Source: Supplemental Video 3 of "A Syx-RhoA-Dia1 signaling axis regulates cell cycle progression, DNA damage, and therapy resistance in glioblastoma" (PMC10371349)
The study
The authors use shRNAs to lower Syx (gene PLEKHG5), an exchange factor that activates the small GTPase RhoA, in human glioblastoma cell lines, and test whether this affects growth and the cell cycle.

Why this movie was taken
It is one of three live recordings made to look directly at cell division, one with a non-targeting control shRNA and two with different Syx shRNAs. This one shows U251 human glioblastoma cells transduced with viruses carrying RFP-H2B and the second Syx shRNA (Syx-sh2), selected with puromycin and plated the day before imaging. It is a single field: phase contrast (grey) shows cell shape, and RFP-H2B (red) labels histone H2B, so it marks the chromatin. A 20x phase objective was used, with one image every 10 min for 24 h; the clock is printed at top left. Scale bar 50 µm.

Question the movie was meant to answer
Over 24 h, what do the individual cells and their chromatin do, does any cell enter or complete division, and if so how long does it take?

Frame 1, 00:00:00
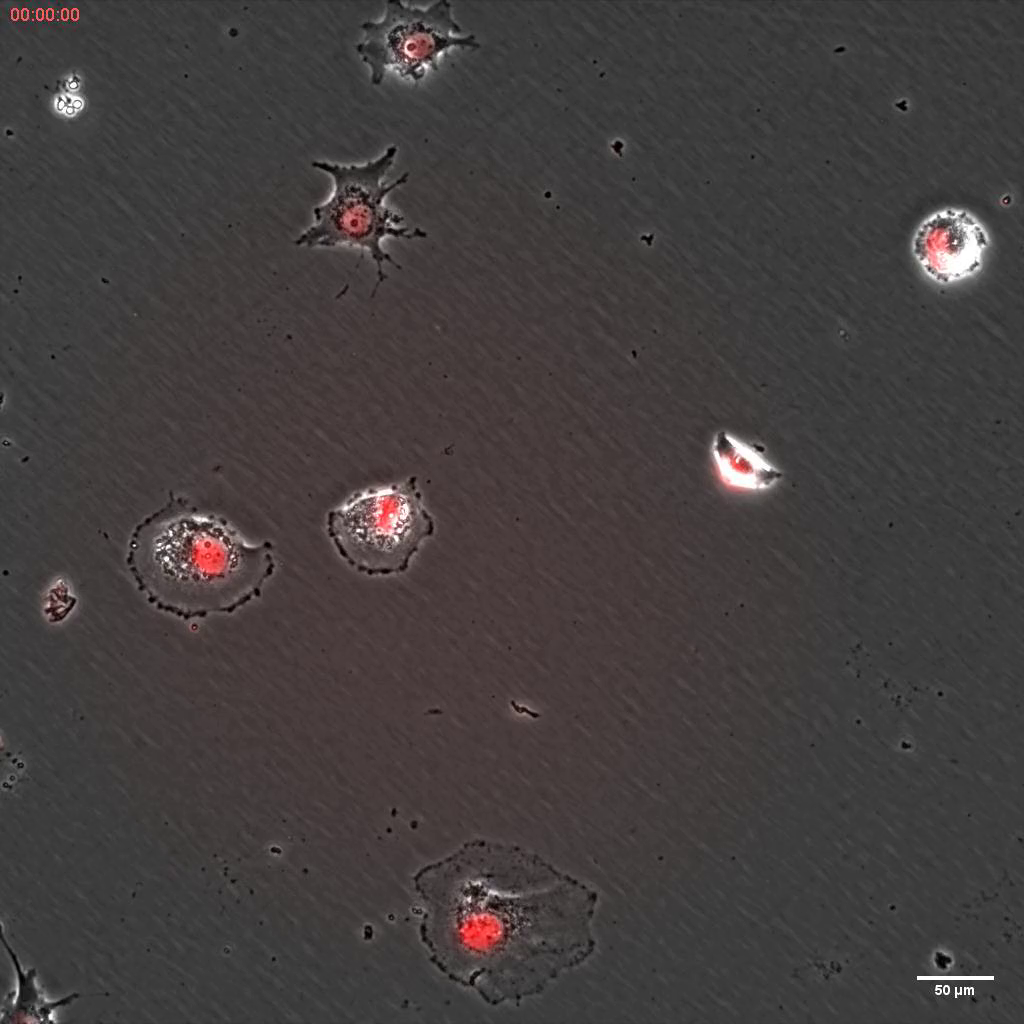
These are human U251 glioblastoma cells, adherent tumour cells that crawl on actin-driven lamellae and normally divide about once a day in culture. To divide, such a cell duplicates its DNA, condenses its chromatin, rounds up, segregates the chromosomes and pinches in two. RhoA drives the cortical contraction behind rounding and the cytokinetic ring, and in other cells it also influences growth signalling and entry into S phase. Syx-sh2 lowers one RhoA activator, so a defect could appear as failure to enter mitosis, a stalled mitosis or failed cytokinesis. RFP-H2B can tell these apart by following the chromatin.

At the start the cells are sparse and appear to be in interphase. In the flattened cells, H2B fills single nuclei, some with dark round areas that are probably nucleoli, and no metaphase plate or separating chromatids are visible. Several cells extend broad, thin lamellae with ruffled edges, the largest spanning about 120 µm, and others are star-shaped with branched processes, which could reflect weak rear retraction under low Rho activity. Two cells have granular, vesicle-rich cytoplasm, perhaps a sign of stress. The round, refractile cell has off-centre chromatin without a clear plate, so poor attachment is as plausible as mitosis.

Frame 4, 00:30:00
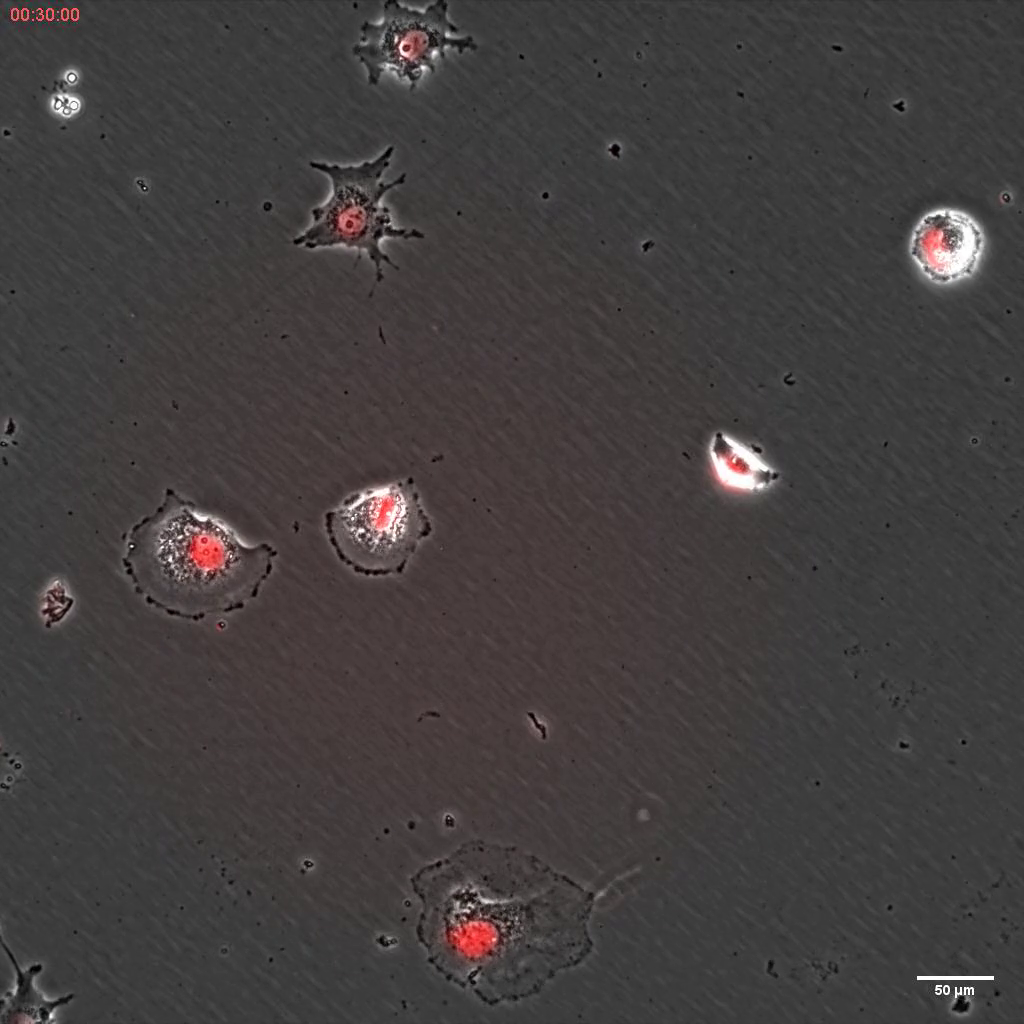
The cells stay in interphase over this half hour and mostly remodel their edges. RFP-H2B still fills single nuclei in the flat cells, with the nucleolus-like dark areas intact, so none shows mitotic condensation; only the widest flat cell's nucleus begins to show a faint bulge on one side as it shifts a few micrometres. The smaller granular cell has a narrow, bar-like H2B signal, but it remains spread, and its phase-bright cytoplasm partly hides the chromatin. This is weak evidence for a metaphase plate.

The larger granular cell draws its margin nearest the nucleus into a smooth concave edge between two attached corners, while its broad lamella persists on the opposite side. Such edges usually reflect actomyosin tension between adhesions, so some contractility probably survives Syx knockdown. The branched cells keep nearly all their processes, in keeping with slow retraction.

The round cell neither forms a plate nor separates its chromatin. Its off-centre H2B is essentially unchanged, which favours poor attachment over normal mitosis, although 30 minutes cannot exclude a stalled one.

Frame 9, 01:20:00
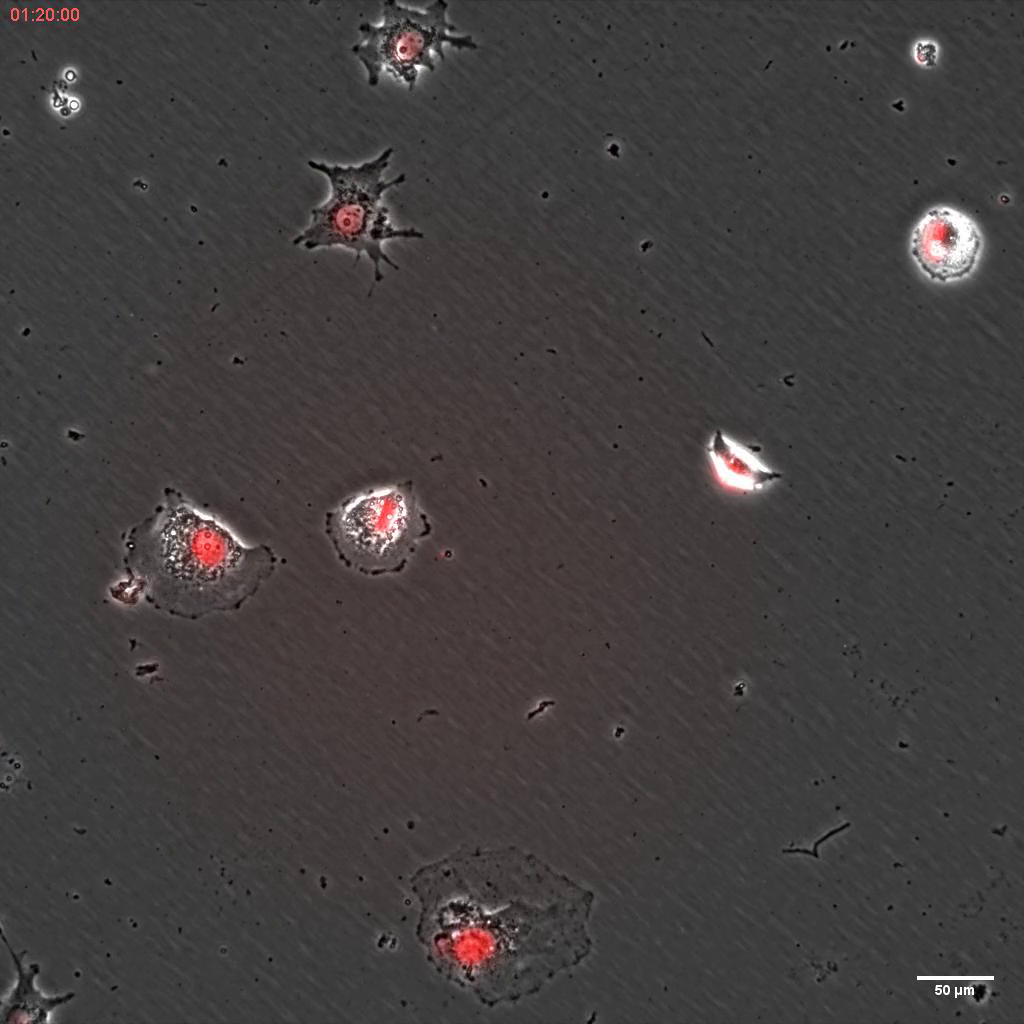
The cells remain in interphase and, strikingly, hardly move. Over 50 minutes the star-shaped cells keep the same processes anchored in place, and no cell travels a body length, whereas labelled control-shRNA U251 cells in the companion recording typically move about 9 µm per hour. Stable adhesions with little retraction would fit low RhoA activity, but stress from recent selection and sparse plating could look the same.

The widest flat cell shows a dim H2B lobe beside its bright main nucleus, clear by 01:00 and still there at 01:20. The cell stays flat with no condensation, so a nuclear bleb or a micronucleus emerging from beside the nucleus is likelier than mitosis.

The larger granular cell's concave margin becomes straighter and phase-brighter as cytoplasm gathers beside the nucleus, probably a local balance of tension and spreading; its nucleolus-like dark areas persist. The clump now touching its margin drifted in, and is probably dead-cell remains.

The smaller granular cell keeps its H2B bar without separating it and stays spread, which further weakens the metaphase reading; bright cytoplasm may mask the rest of the nucleus. The round cell's H2B also stays off-centre with no plate, and its thin scalloped skirt suggests a partly attached cell.

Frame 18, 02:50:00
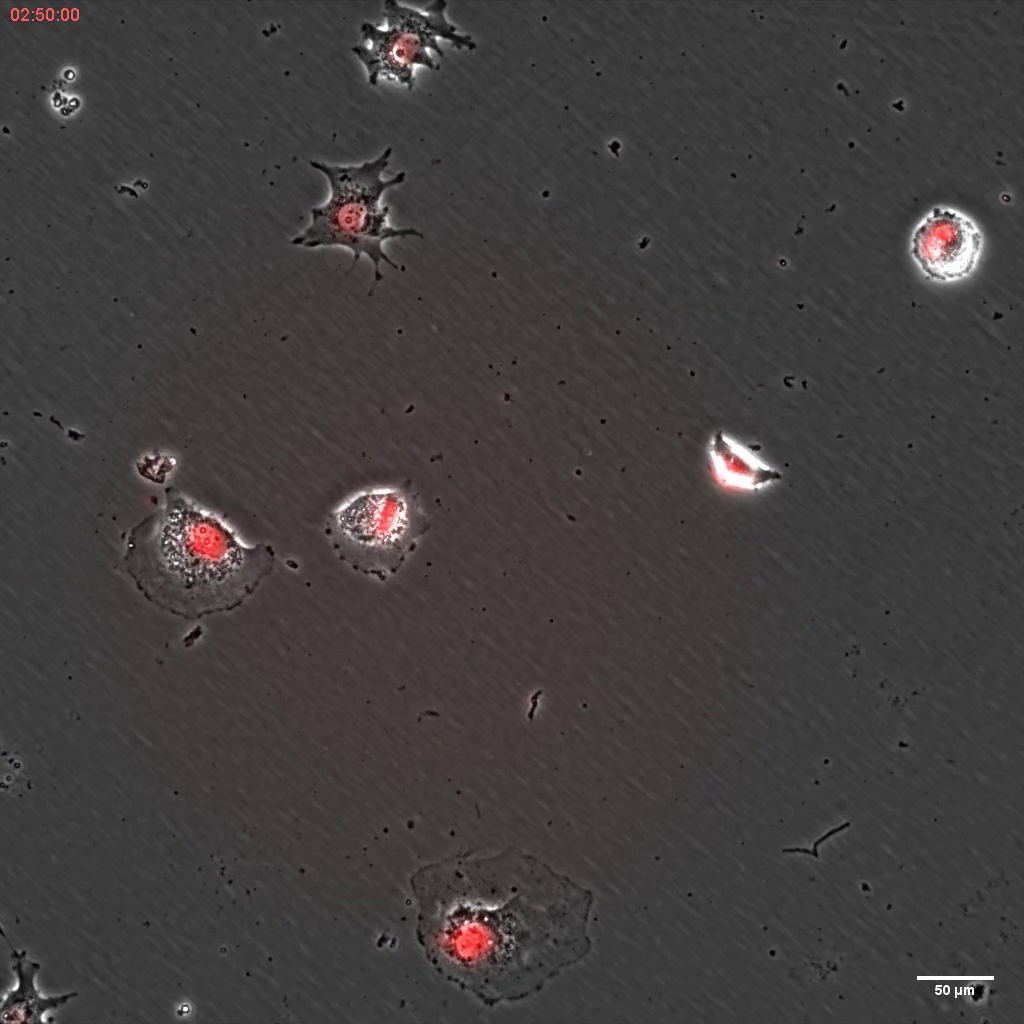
The cells stay in interphase for another 90 minutes, with small rearrangements inside and one margin starting to give way. In the flat cell with the widest lamella, vesicles regather around the nucleus and the pale gap above it fills, which microtubule-based transport or actin flow could do. By 02:50 the lamella edge on that same side begins to curve inward by a few micrometres, leaving faint fibres on the substrate, so the cell is probably pulling on adhesions there while the rest of its margin holds. The dim H2B lobe beside its nucleus persists.

The larger granular cell keeps its concave edge, and its nucleus moves about 4 µm toward it without changing shape, probably under cytoskeletal forces; its nucleolus-like areas persist, so its chromatin is not condensing for mitosis. The clump leaves its margin and reappears by the upper corner, so it was only loosely attached.

The smaller granular cell has now kept its H2B bar for over two hours without separating it. Metaphase in cultured human cells usually takes well under an hour, so a normal division is unlikely; a partly masked interphase nucleus fits better, though arrest remains possible. The round cell's cytoplasm and H2B rearrange, showing it is not inert, but no plate forms.

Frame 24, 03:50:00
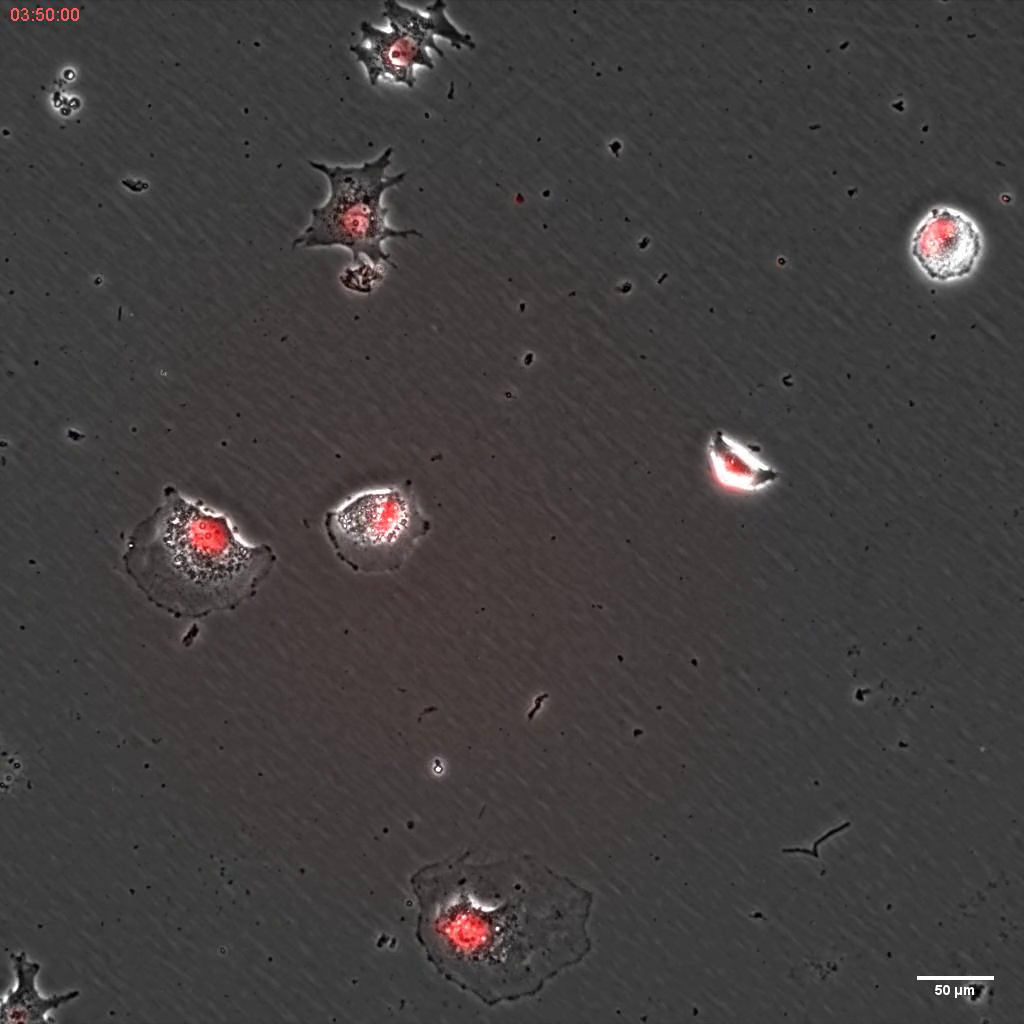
No cell enters or completes division in this hour, and most stay anchored. The star-shaped cell has the most obvious new contact: the dead-looking clump drifts across open substrate in about half an hour, then stays against its branched processes, probably stuck to its surface. The longest process there is no longer distinct. It may have shortened, although the clump hides part of it; engulfment is not evident.

In the widest flat cell, the pale gap beside the nucleus reopens, so the earlier vesicle regathering was reversible cytoplasmic remodelling rather than lasting relocation. Its lamella edge beyond that gap withdraws another few micrometres, a slow retraction that again suggests working contractility. The H2B outline looks uneven because the dim side lobe persists and bright vesicles overlie the nucleus; the cell stays flat, so this is not evidence of early condensation.

The smaller granular cell's H2B bar turns patchier among bright vesicles without separating, favouring a masked interphase nucleus over an arrested plate. The round cell's cytoplasm redistributes more evenly, but its chromatin remains off-centre, with no anaphase.

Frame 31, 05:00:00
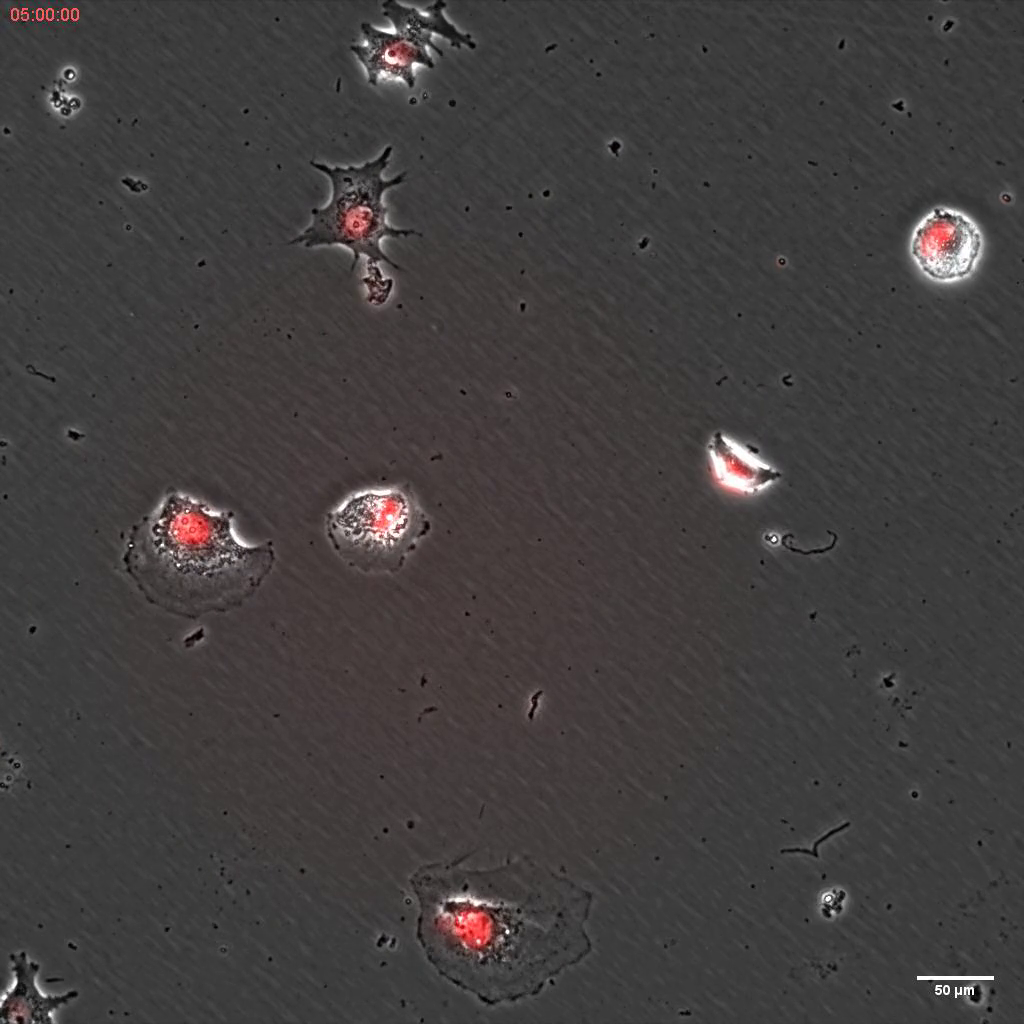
No cell enters or completes division in this interval; the main event is nuclear repositioning in the larger granular cell. Its nucleus shifts about 12 µm along the concave side, two-thirds of it after 04:20, stretching into an oval on the way, while the outer lamella stays put. Cytoplasm fills the margin beside the nucleus and leaves a shorter, deeper notch near the opposite corner. Unequal actomyosin tension or microtubule motors probably move the nucleus; its nucleolus-like areas persist, so it remains in interphase.

In the widest flat cell, the dim H2B lobe still sits beside the bright main body. A lobed nucleus or a neighbouring small one could produce this, but no chromatid separation was seen, so it is not evidence of anaphase. The same cell's retracting edge is now a clear arch with thin fibres outside it, the trails left when a lamella withdraws from fixed adhesions.

The smaller granular cell keeps its H2B bar and the round cell its off-centre chromatin; neither progresses. Beneath the star-shaped cell, the dead-looking clump pivots and lengthens but stays attached, so it appears tethered rather than engulfed.

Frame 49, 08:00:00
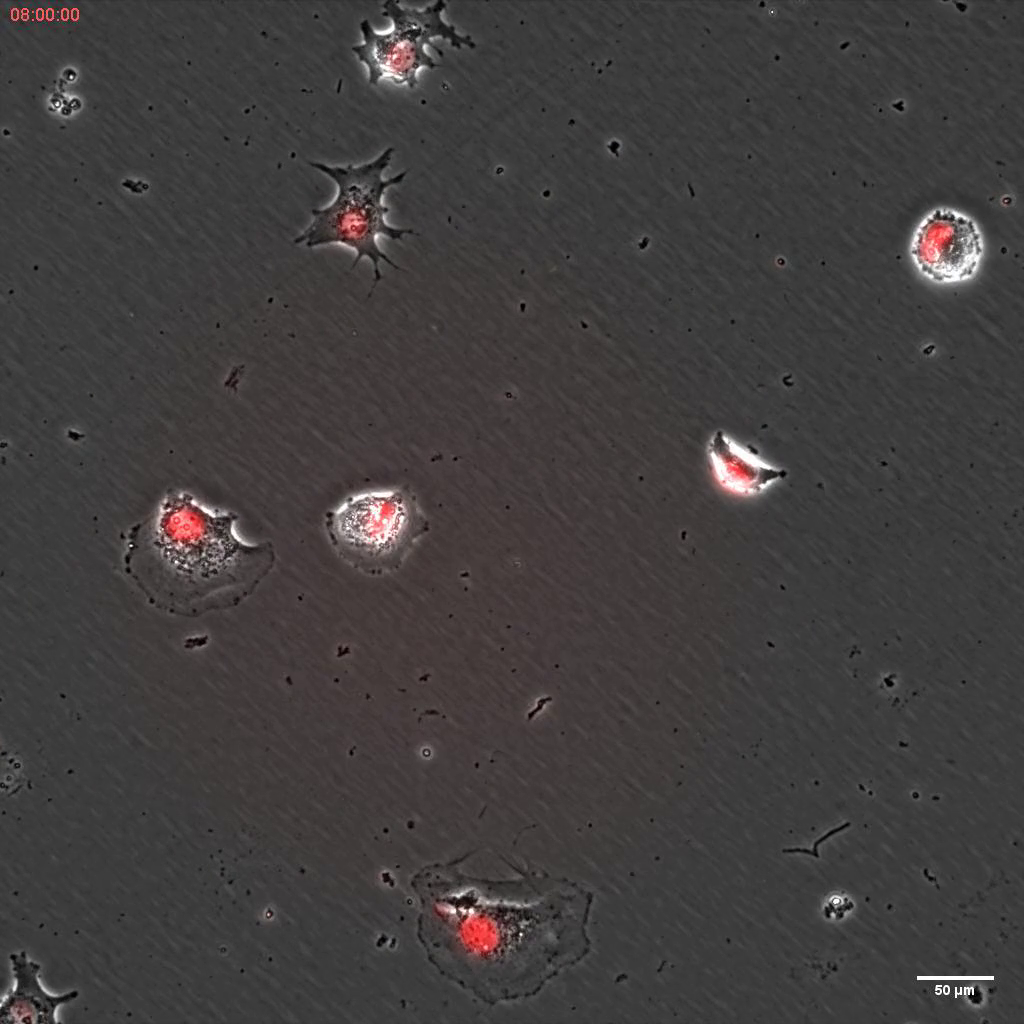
No cell enters or completes division in these three hours. Eight or so asynchronous cells cycling daily should have given two or three divisions by now, so the absence hints at slowed cycling, although the sample is small and there is no control in this field.

The widest flat cell's side lobe comes clear of the nucleus as a small, separate H2B body beside the dark perinuclear granules. It resolves gradually as the main nucleus shifts away, without chromosome condensation or rounding. This favours a micronucleus or nuclear bleb, perhaps left by an earlier segregation error, over anaphase; engulfed chromatin is also possible. Above it the lamella keeps withdrawing, roughly 6 µm further, and more retraction fibres stretch across the bared substrate.

The larger granular cell's nucleus travels another 9 or 10 µm along the same side until about 06:20, then returns about 7 µm, so the forces on it reverse. It rounds up and keeps its nucleolus-like areas while vesicles collect on its lamellar side. The smaller granular cell's H2B bar and the round cell's off-centre chromatin still do not separate.

The star-shaped cell loses the clump within half an hour, exposing the process beneath, which had been masked rather than retracted.

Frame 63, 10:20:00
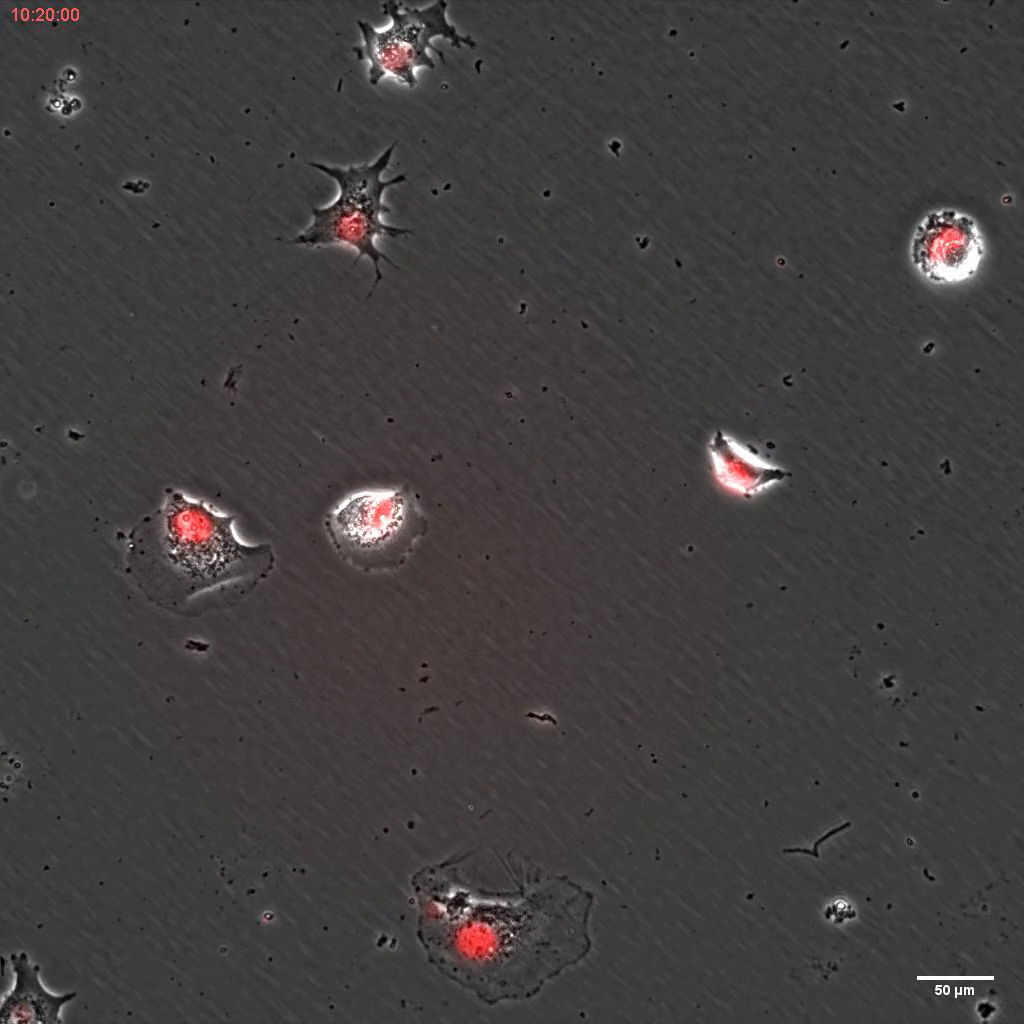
No cell enters or completes division by 10 h 20 min; the clearest change is inside the round cell. Its H2B moves from the edge toward the centre and curves around a rounded body, while phase-bright cytoplasm gathers on the opposite side, mainly after about 9 h 30 min. The chromatin forms no plate and does not split, so this is probably cytoplasmic flow pushing and bending an interphase nucleus, although slow rolling or a disordered arrested mitosis cannot be excluded.

The widest flat cell keeps withdrawing its upper lamella. The arched edge moves about 8 µm closer to the perinuclear granules and a fan of thin retraction fibres is left outside it, so this side is slowly losing its hold while the opposite margin stays spread. Actomyosin tension against fixed adhesions would explain the arch. Its small H2B body becomes rounder and stays separate, which fits a micronucleus.

The larger granular cell sharpens a ridge across its lamella, perhaps a membrane fold or contractile actin arc, and its nucleus shifts about 5 µm toward the notch with nucleolus-like areas intact. The isolated star-shaped cell extends one upper process by roughly 6 µm without moving its body, so protrusion continues without net migration.

